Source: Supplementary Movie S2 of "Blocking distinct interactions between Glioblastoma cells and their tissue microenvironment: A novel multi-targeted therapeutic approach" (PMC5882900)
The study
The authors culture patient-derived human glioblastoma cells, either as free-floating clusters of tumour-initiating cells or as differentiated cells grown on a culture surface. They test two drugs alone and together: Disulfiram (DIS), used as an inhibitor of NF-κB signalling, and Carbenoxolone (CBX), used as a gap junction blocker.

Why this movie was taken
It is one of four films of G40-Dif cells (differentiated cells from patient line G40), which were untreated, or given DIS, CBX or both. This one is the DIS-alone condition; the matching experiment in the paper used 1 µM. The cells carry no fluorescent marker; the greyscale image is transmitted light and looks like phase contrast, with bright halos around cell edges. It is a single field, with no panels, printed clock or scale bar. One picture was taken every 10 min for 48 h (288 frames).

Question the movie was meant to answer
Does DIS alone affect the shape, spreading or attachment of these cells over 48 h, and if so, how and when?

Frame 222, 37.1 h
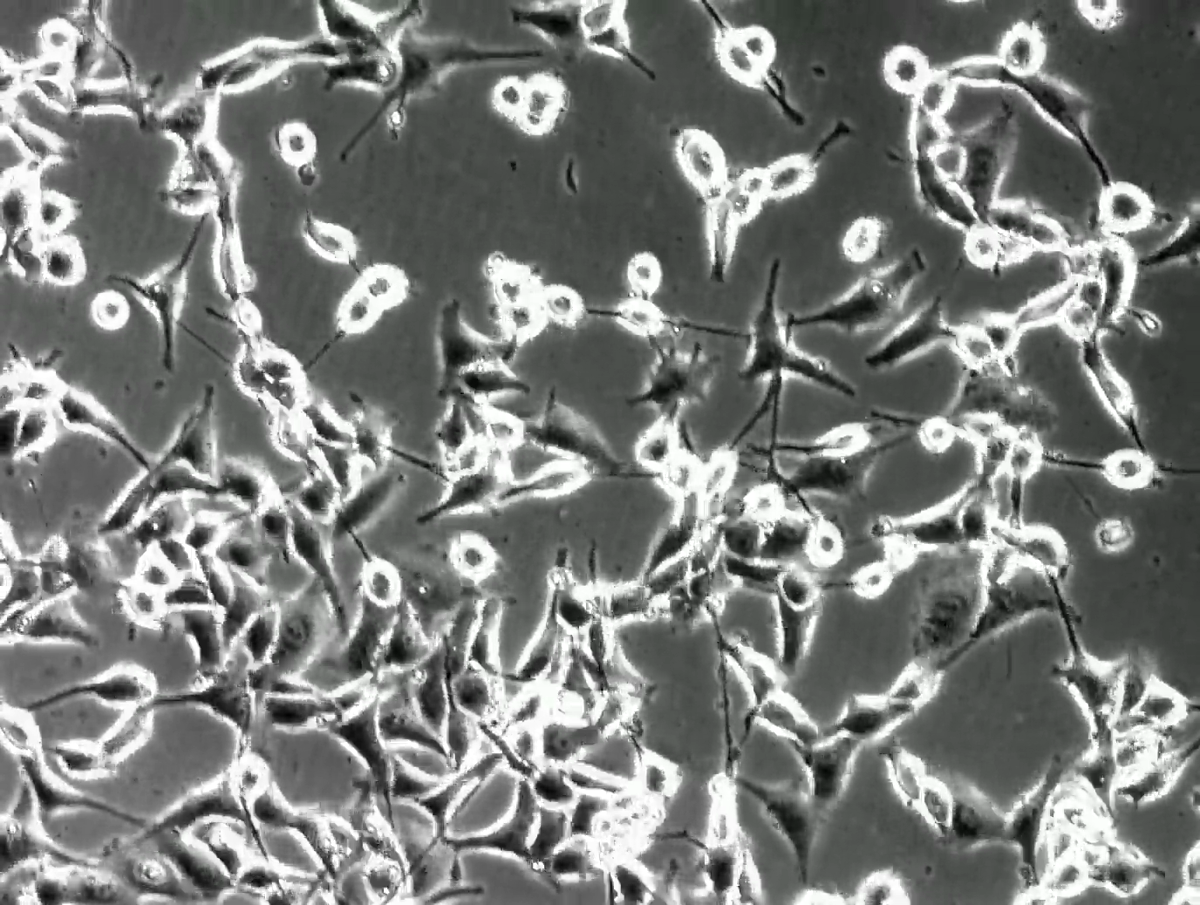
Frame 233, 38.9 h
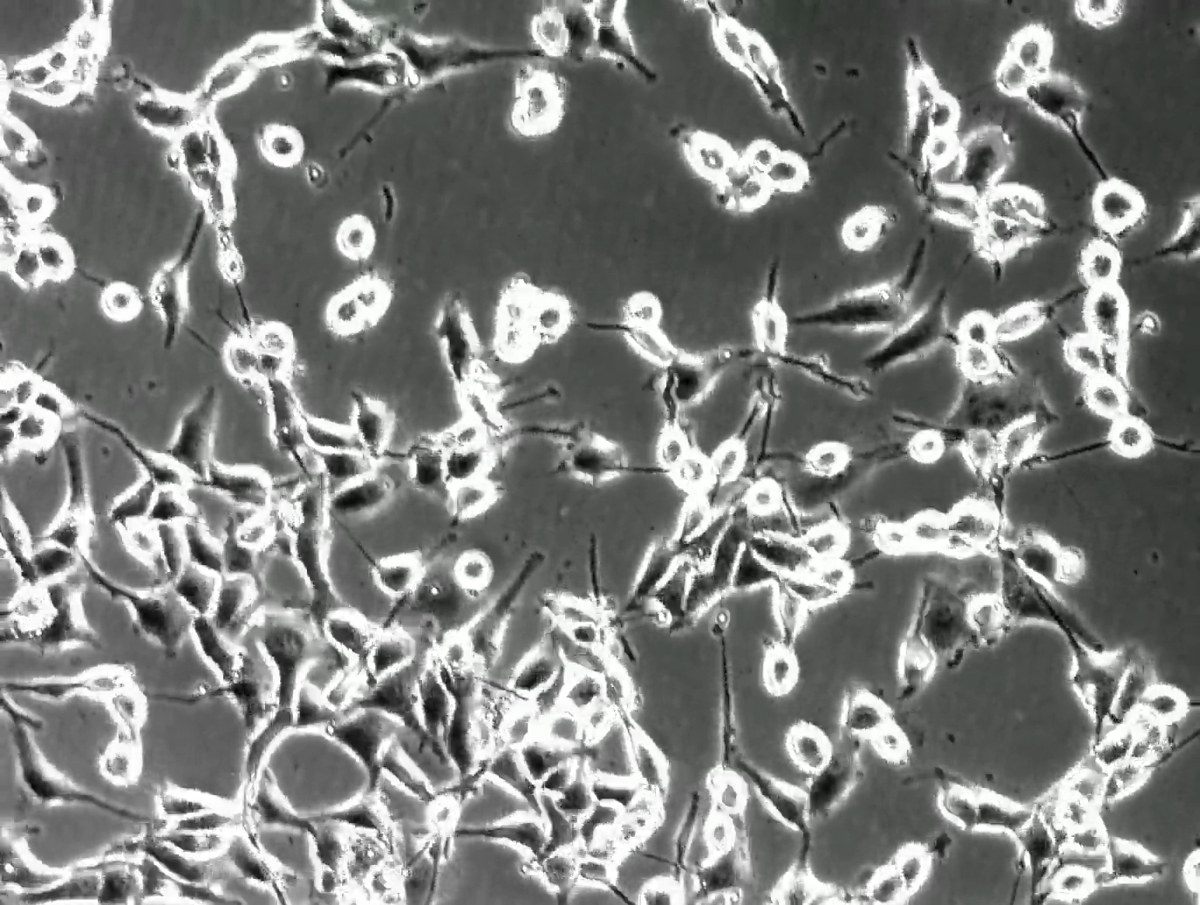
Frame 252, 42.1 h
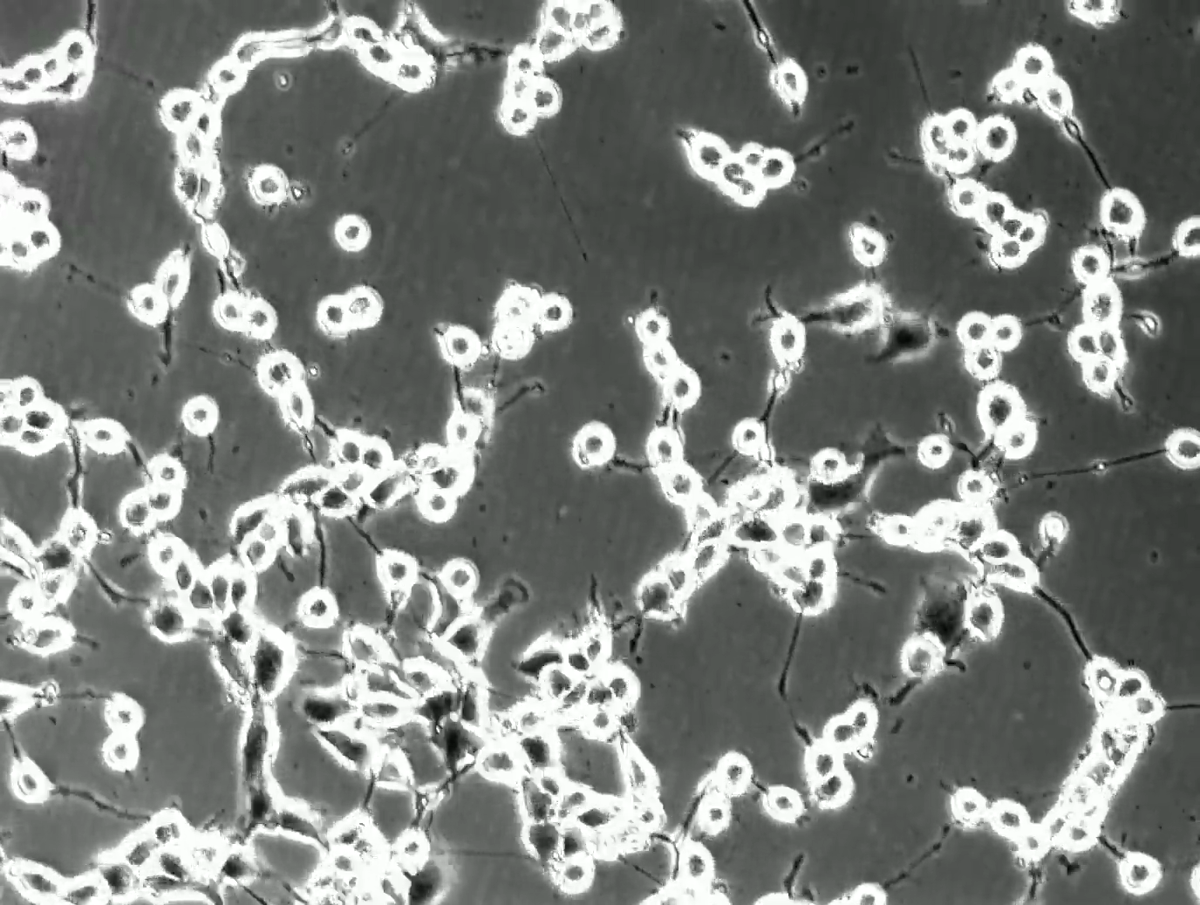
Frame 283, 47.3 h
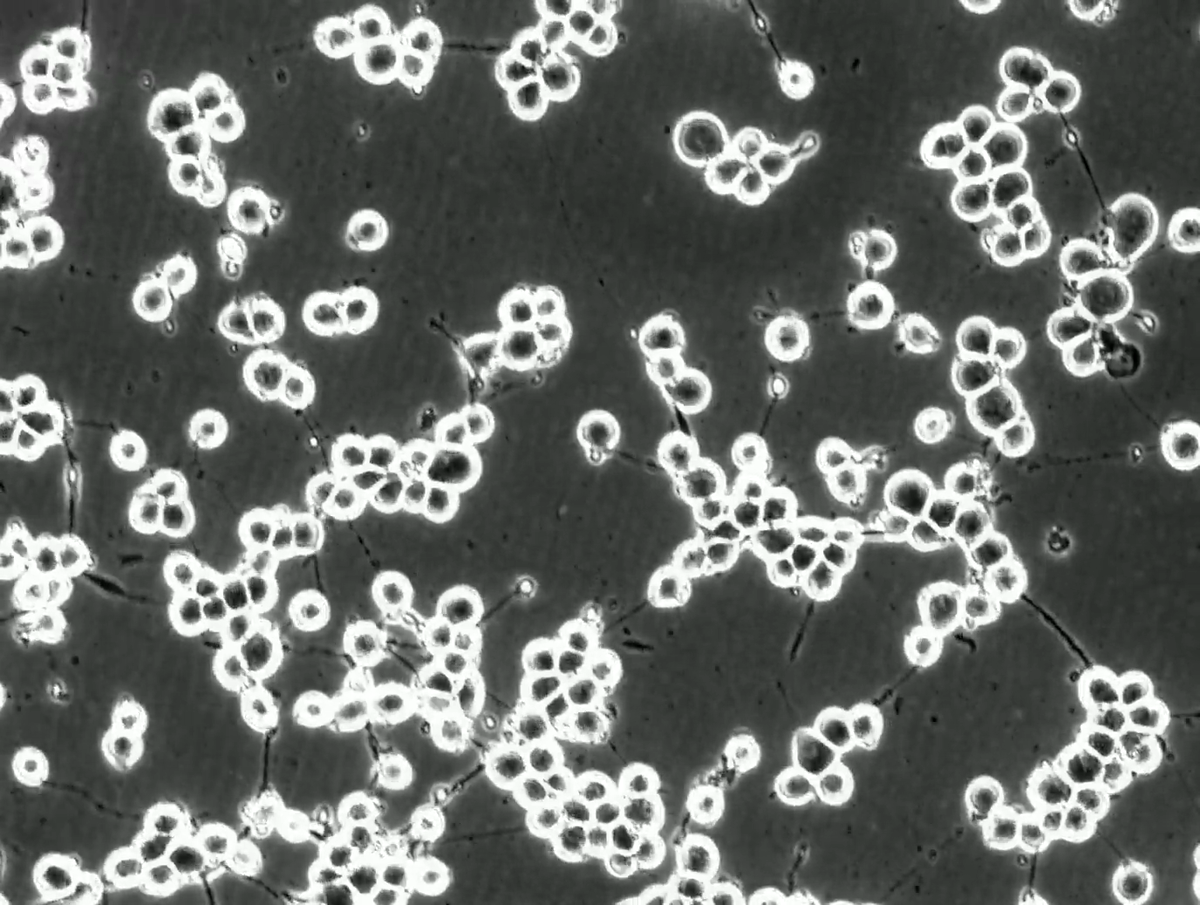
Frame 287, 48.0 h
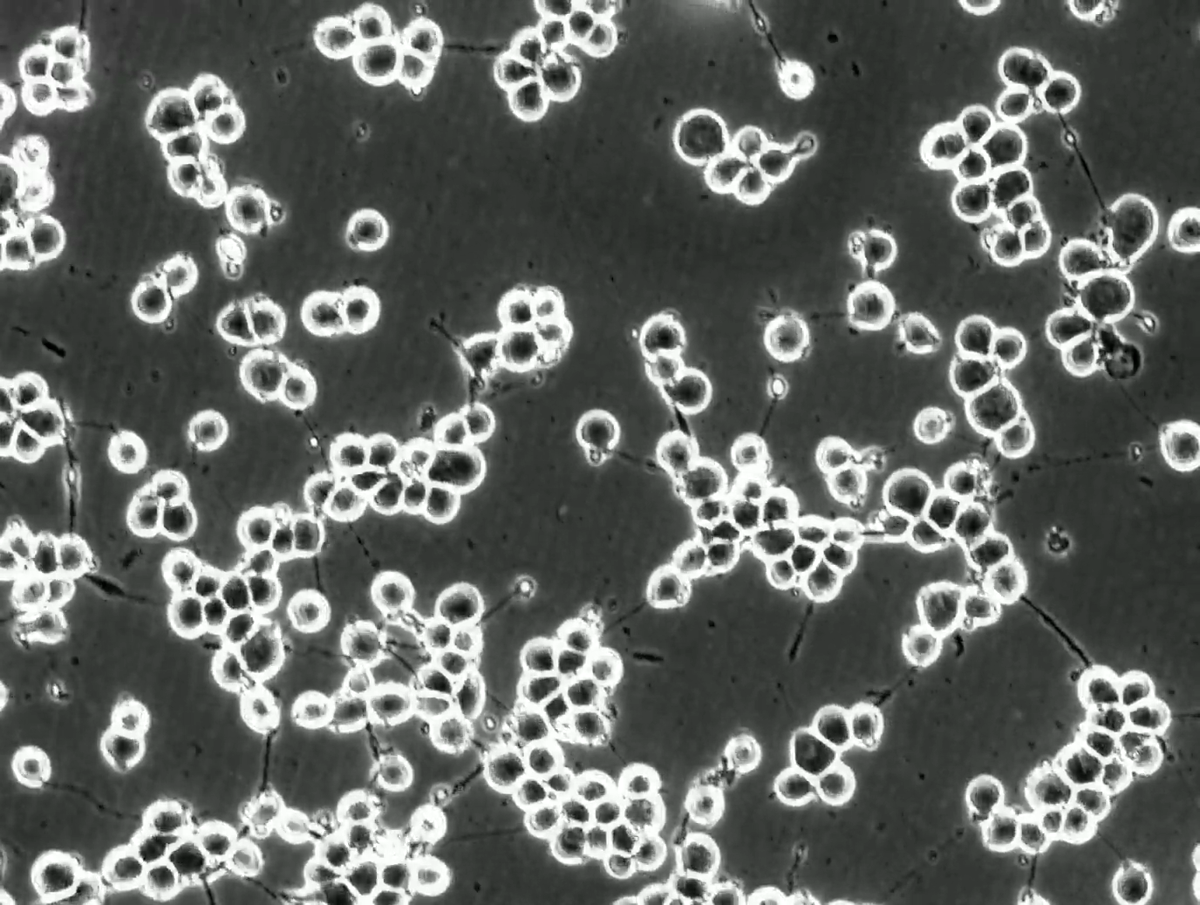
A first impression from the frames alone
Terminal swelling appears earlier and stronger in clustered cells than in isolated ones, as if it passes between neighbours. Seen: by 46.5-47.3 h several adjacent cells in the upper-right clusters have ballooned, lost brightness inside and pressed together. By 48.0 h most clusters look grey and enlarged, while several isolated spheres and isolated pairs keep bright rings and nearly their former size. Earlier the order was reversed, with crowded cells slowest to round. Established: some lytic deaths, ferroptosis among them, can propagate between neighbouring cells, and connexin or pannexin channels can pass ions and ATP. Inference: swelling may be non-cell-autonomous, through junctional coupling or released oxidants, which would bear directly on a DIS plus CBX study. Larger cells swelling first, or cluster cells having rounded earlier, are simpler alternatives.

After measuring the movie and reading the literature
Late swelling sweeps the field, not cell-to-cell
In the last two and a half hours of the single disulfiram film most rounded tumour cells swell, lone cells as readily as touching ones, in a right-to-left sweep that begins as the light in the empty background collapses, so a disturbance in the dish is a likelier but unproven cause than a signal passed between neighbours.

At the end of the disulfiram film most of the rounded glioblastoma cells swell. They enlarge, press together and lose their bright interiors, starting in the upper right. By tracked area, 188 of 206 cells passed the swelling threshold. The first reader saw a real event.

Crowding does not bring it on. Of the lone cells 21 of 22 passed the threshold, against 65 of 80 cells with three or more contacts. Measured by outer radius on sides facing empty background, the same way for all cells, lone cells began at frame 280.5 and crowded ones at 280.5; radii grew by 16% and 9%, a difference in the opposite direction to the claim but not significant. One part of the impression is right: lone cells keep bright interiors longer, and half never darken to threshold.

If touching cells passed a signal, they should start together more than nearby cells do. They did not, whereas simulated contact spread was found in every run. This speaks against spread by contact; it does not test connexins.

Position orders the event. It runs from right to left, in lone cells too. The light in empty areas falls from frames 273-274, unevenly and even far from cells, and 130 of 131 cells with a lasting radius gain start at frame 273 or later. No such fall occurs earlier or in the other three films. The two changes share roughly one axis. Phase-contrast background depends on the liquid surface, so I infer that something in the dish changed and timed the swelling.

That cause is untested: no record of medium, lamp or death exists, and there is one film. Several measurements also count against it. The swelling front is about six times slower than the light change, 63 of 131 cells start after most of the fall, and 44 of 175 never respond. Independent late swelling, or a diffusible death wave at a speed close to published ferroptotic waves, remains possible.

The paper shows this end state as its 48 h panel, called non-adherent clusters, and mentions neither swelling nor the light change. Its own assays show little loss of these cells and almost no DNA fragmentation at 1 uM (Fig. 2f,g), so the last frames should not be read as the ordinary effect of that dose. Rounding, however, began hours before the light fell, and Fig. 5e also reports loss of movement, so nothing here overturns the reported loss of attachment.

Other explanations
1. Contact or gap-junction spread (first reader): 0.03. For: adjacent cells do swell together in places and darkening is commoner with more neighbours. Against: 194 contact pairs were no more alike than locally shuffled cells (swelling 4.97 v 4.52+-0.22 frames, p 0.98; darkening 4.69 v 4.82+-0.23, p 0.28); the same test found simulated contact spread in all 60 runs. Connexins themselves were not tested. Shared borders can push the swelling differences up; darkening does not depend on borders.

2. Diffusible death wave not needing contact (ferroptosis-like): 0.12. For: directional front of about 6.5 um/min (5.6-7.6; scale read by eye, about 0.53 um/px), near the published 5.5 um/min, and contact is not required there. Against: does not explain the background fall in empty areas; the linear front explains 43% of onset variance; no death or oxidant marker.

3. Independent late swelling from DIS, with the optical event unrelated: 0.2. For: cells were rounding and shrinking hours before; nearly half start well after the light begins to fall. Against: timing and axis shared with the background; little toxicity at 1 uM in Fig. 2f,g.

4. Purely optical, no enlargement: 0.05. For: brightness, saturation and sharpness change too, and ray radii grow only 9-16%. Against: neighbours press and deform against each other and group outlines grow.

5. Larger cells first: not seen; larger initial area goes with slightly later onset (rho 0.20).

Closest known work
Nearest opened: PMC11639682 (passages), ferroptotic waves at about 5.5 um/min crossing gaps up to about 120-200 um. Same: directional spread, no need for contact, similar apparent speed. Different: death and oxidant reporters, inhibitors, millimetre distances, no background fall. PMC10082838 (passages): liquid-surface curvature misaligns phase contrast and changes background; same optical principle, no swelling or change over time. PMC5882900 (source, opened): same movie, reports detachment and clustering only. Search abstracts only: PMC7017005 (DSF/Cu, ferroptosis), PMC4496347 (gap-junction bystander apoptosis), PMC11393741 (oncosis review). What is left as new is only a caution about the final frames of this one film.

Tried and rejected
Contact spread: local-shuffle test on swelling and darkening, with simulated positive control. Size-first: not seen. Drift: none from frame 268. Uniform exposure change: the fall is uneven across the field. Halo fading as source of the background fall: not seen in DIS+CBX, and the fall occurs far from cells. Rising numbers of moving specks as a contamination sign: no rise. Watershed growth (x1.5-2.3) as a size measure: exaggerated, replaced by free-facing ray radii (x1.09-1.16) and group outlines. My earlier statement that the paper shows DIS toxicity at this dose was wrong for 1 uM and is withdrawn.

